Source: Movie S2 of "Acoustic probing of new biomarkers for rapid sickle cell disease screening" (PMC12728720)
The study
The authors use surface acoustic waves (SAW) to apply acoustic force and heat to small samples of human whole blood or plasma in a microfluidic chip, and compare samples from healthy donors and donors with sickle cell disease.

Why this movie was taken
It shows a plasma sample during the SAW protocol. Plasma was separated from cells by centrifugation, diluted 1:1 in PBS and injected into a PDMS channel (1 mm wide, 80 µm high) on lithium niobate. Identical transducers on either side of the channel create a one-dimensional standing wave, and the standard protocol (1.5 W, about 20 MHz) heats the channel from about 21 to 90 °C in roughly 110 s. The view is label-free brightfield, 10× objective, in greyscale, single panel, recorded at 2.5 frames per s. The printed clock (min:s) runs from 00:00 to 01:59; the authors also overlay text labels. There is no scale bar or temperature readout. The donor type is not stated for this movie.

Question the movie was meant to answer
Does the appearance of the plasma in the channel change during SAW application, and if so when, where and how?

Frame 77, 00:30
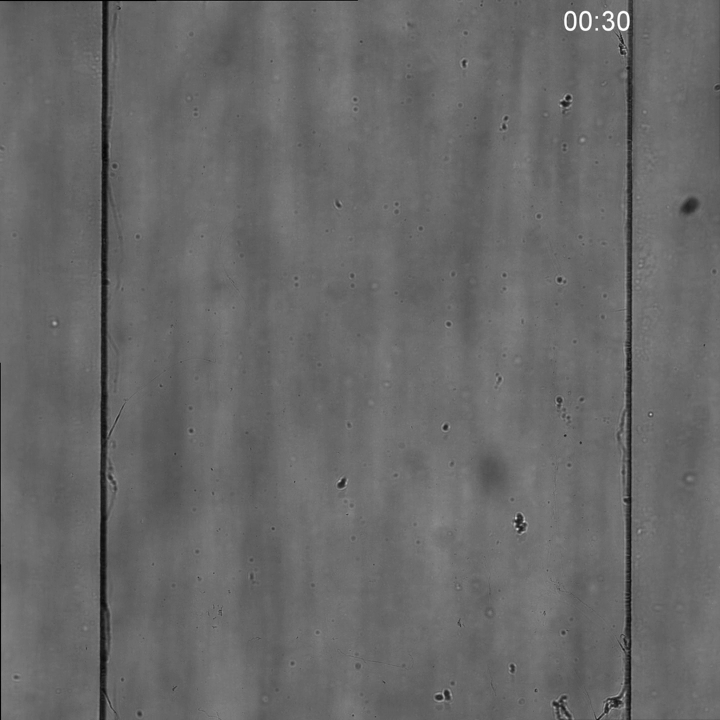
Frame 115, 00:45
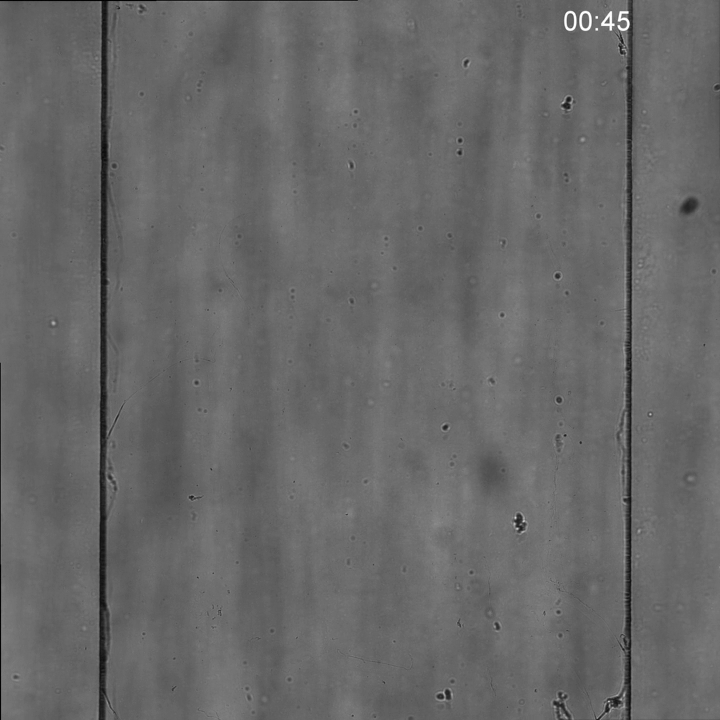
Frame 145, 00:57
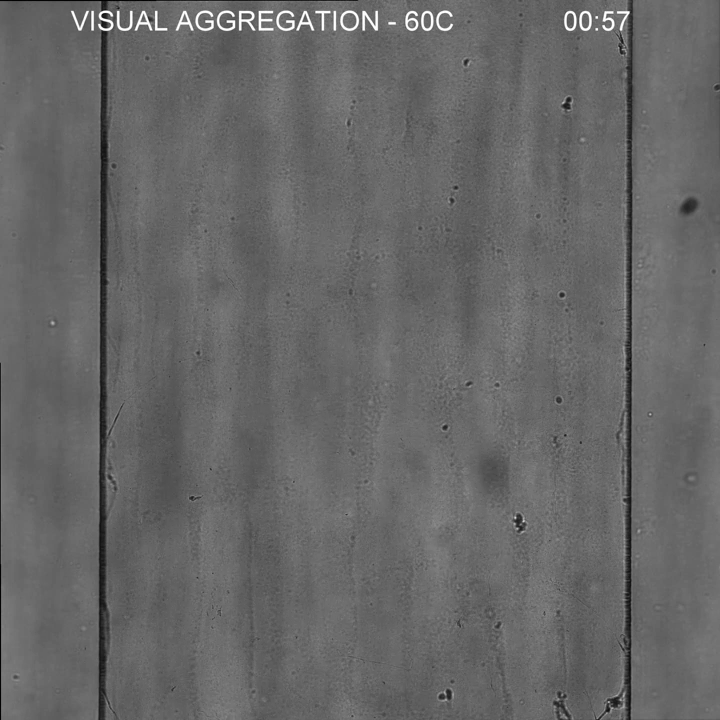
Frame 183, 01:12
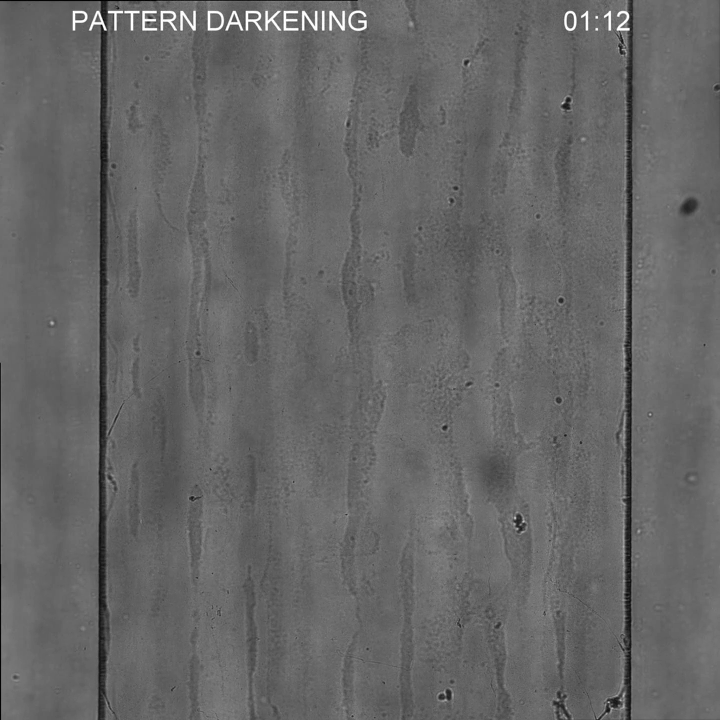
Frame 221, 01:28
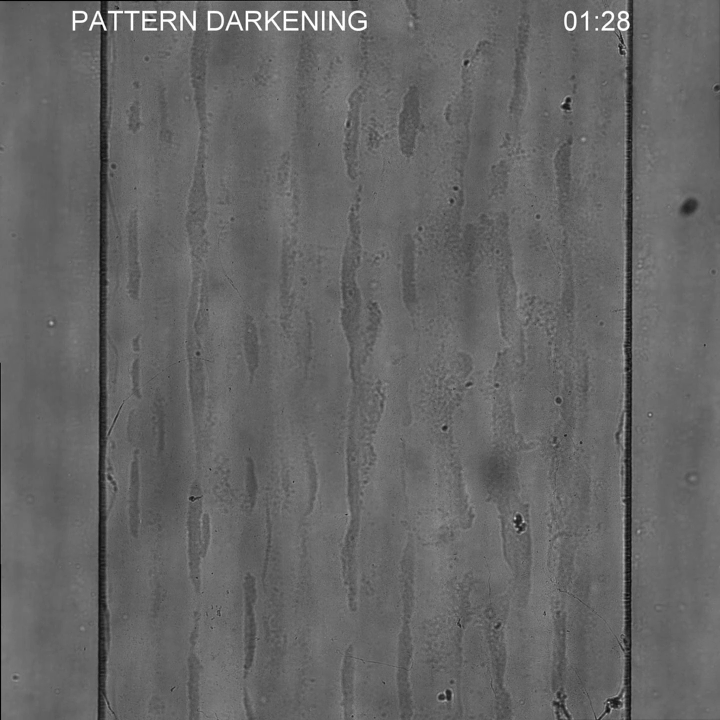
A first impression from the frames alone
Aggregate appears as a channel-wide haze and grain, then the gaps clear as the bands darken. Seen: faint dimming from about 00:46 affects the gaps as well as the lines. Grain follows at about 00:49-00:57, and smooth-edged bands at about 01:02-01:05. By 01:12 the gap haze has fallen by about half while band contrast has roughly doubled. Known: radiation force scales with particle volume, so single proteins and small clusters should not be trapped. Inference: proteins first aggregate everywhere, and the field collects the clusters once they are large enough. The delay between haze and gap clearing could then report cluster growth. Alternatives are haze clusters coarsening into fewer objects, leaving the focal plane, or losing contrast as focus drifts.

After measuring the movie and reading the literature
Heated plasma clouds everywhere before dark lines form
In one recording of plasma heated by sound waves, the whole channel turned faintly cloudy at just under 60 °C, several seconds before dark protein lines formed, while the spaces between the lines later cleared only slightly and only in parts.

Plasma heated by standing sound waves is described in the source paper as precipitating and aggregating at pressure nodes, and is measured only there. The movie shows that cloudiness comes first and everywhere. From about frame 112 (00:44) the channel dims; by frame 141 it has lost about 2%, and the peak of its brightness histogram has moved as a whole. Haze reaches a fixed level before band contrast does in 12 of 12 tiles, by 2.4-7 s, after removing local illumination drift, and also when each signal is scaled to its own size. It starts at lower mid-channel and the clump side. Fine grain follows, then grains line up and smooth bands appear.

The second half of the finding is mostly not upheld. The reported halving of gap haze by 01:12 appears only when gaps are chosen because they end bright. Bright halos beside bands and uneven lamp or frame drift add to it. Without these, mean gap haze recovers 7% by 01:12 and 14% by 01:28; gaps brighten clearly in 5 of 12 and then 7 of 12 tiles, while others darken. More than 14 px from strong bands there is little clearing on average. Gap brightening could account for at most half of the added darkness.

Bulk aggregation followed by collection at nodes remains the best account, because bands follow the haze, are spaced by about half a wavelength and grain drifts toward them. But that drift is too slow to cross a gap, one early time point also showed it, and the tracking recovers only about half of an injected motion. That clusters must reach a trapping size is consistent with bead experiments and untested here: no cluster size, label, heat-only or sound-only run exists. Coarsening in place, sticking or loss of focus could explain the small clearing that remains.

In the whole-blood movie the fluid darkens widely after lysis and recovers by under a tenth between the old red-cell lines, too confounded to count as a repeat.

One addition: gaps darken again between 01:28 and 01:58 in 11 of 12 tiles, above about 80 °C on the paper's heating curve. The paper's nodal curve also steepens there, and its purified globulin and albumin darken only above 75 °C. The near-60 °C haze is unassigned; fibrinogen melts lowest in plasma calorimetry and is a candidate only. Serum or fibrinogen-depleted plasma, and a heat-only run, would test this.

The physics is ordinary. What is left is a caution, from one run, that a nodes-only readout mixes precipitation with collection.

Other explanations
(1) Bright halos beside thickening bands plus selection and illumination drift: shown to make most of the apparent half-clearing (bins within 4-7 px; drift). Very likely (80%) the main source of the first reader's number; they cannot make the initial haze.
(2) Coarsening in place without transport: grain autocorrelation widens (lag-1 0.44 at 130-136, 0.57 at 183), but gap grain amplitude does not fall or rise clearly. Not excluded as cause of the small residual clearing, about 30%.
(3) Clusters leaving focus, settling or sticking: static grain patches are visible; single focal plane, untested, about 15% for the residual clearing.
(4) Focus drift: wall minimum 28.9 to 27.2 and outside spot about 97-98 across 115-183; fine detail drops about 10% at 125-135 when a text label appears, perhaps re-encoding, then stays flat. Under 5% for the haze.
(5) Precipitation at nodes only: against it, the 12 of 12 order. Weak correlation with the final pattern exists already at 118 (r 0.12), contaminated by trapped particles, so very faint early banding is not excluded.

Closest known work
Nearest: PMC12728720 (opened), the source. Same movie and the same two-step darkening at nodes; what is left as new is the gap measurement: haze before bands in 12 of 12 tiles, weak patchy clearing, second gap darkening in 11 of 12.
PMC5539529 (opened, passages): 3 and 10 µm beads form strips in a standing wave, 1 µm beads do not; same size principle, but fixed beads, not growing protein.
PMC12186261 (opened, passages): lipid crystals banded at ultrasound nodal planes, sparser between; no haze-to-band time course, not protein.
PMC10215096 (opened, passages): plasma calorimetry peaks near 50 °C (fibrinogen), 62 (albumin), 68 (immunoglobulin); no acoustics.
PMC8401515, PMC12694094 (not opened): SAW heating of channels.
The source's ref. 38 (earlier acoustic protein-ligand assay) was not found by search and may show the same order.

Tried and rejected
Half-clearing of gaps: rejected; late-brightness mask is circular, and distance, featureless and drift-corrected masks leave 7-14%. My own earlier claim that only the upper half clears and that the second darkening starts in the lower half: withdrawn, local outside drift produces much of it (both halves recover about 14% by 221 after correction). Gap loss equals band gain: fails, at most half. Depletion profile versus distance: bins >14 px from bands show little or no clearing. Grain tracking: first script gave no output, rerun; the 126 value is positive before bands, control under-recovers. Projection on the final pattern: contaminated by particles. Residual caution: the outside correction interpolates across the channel from two sides.

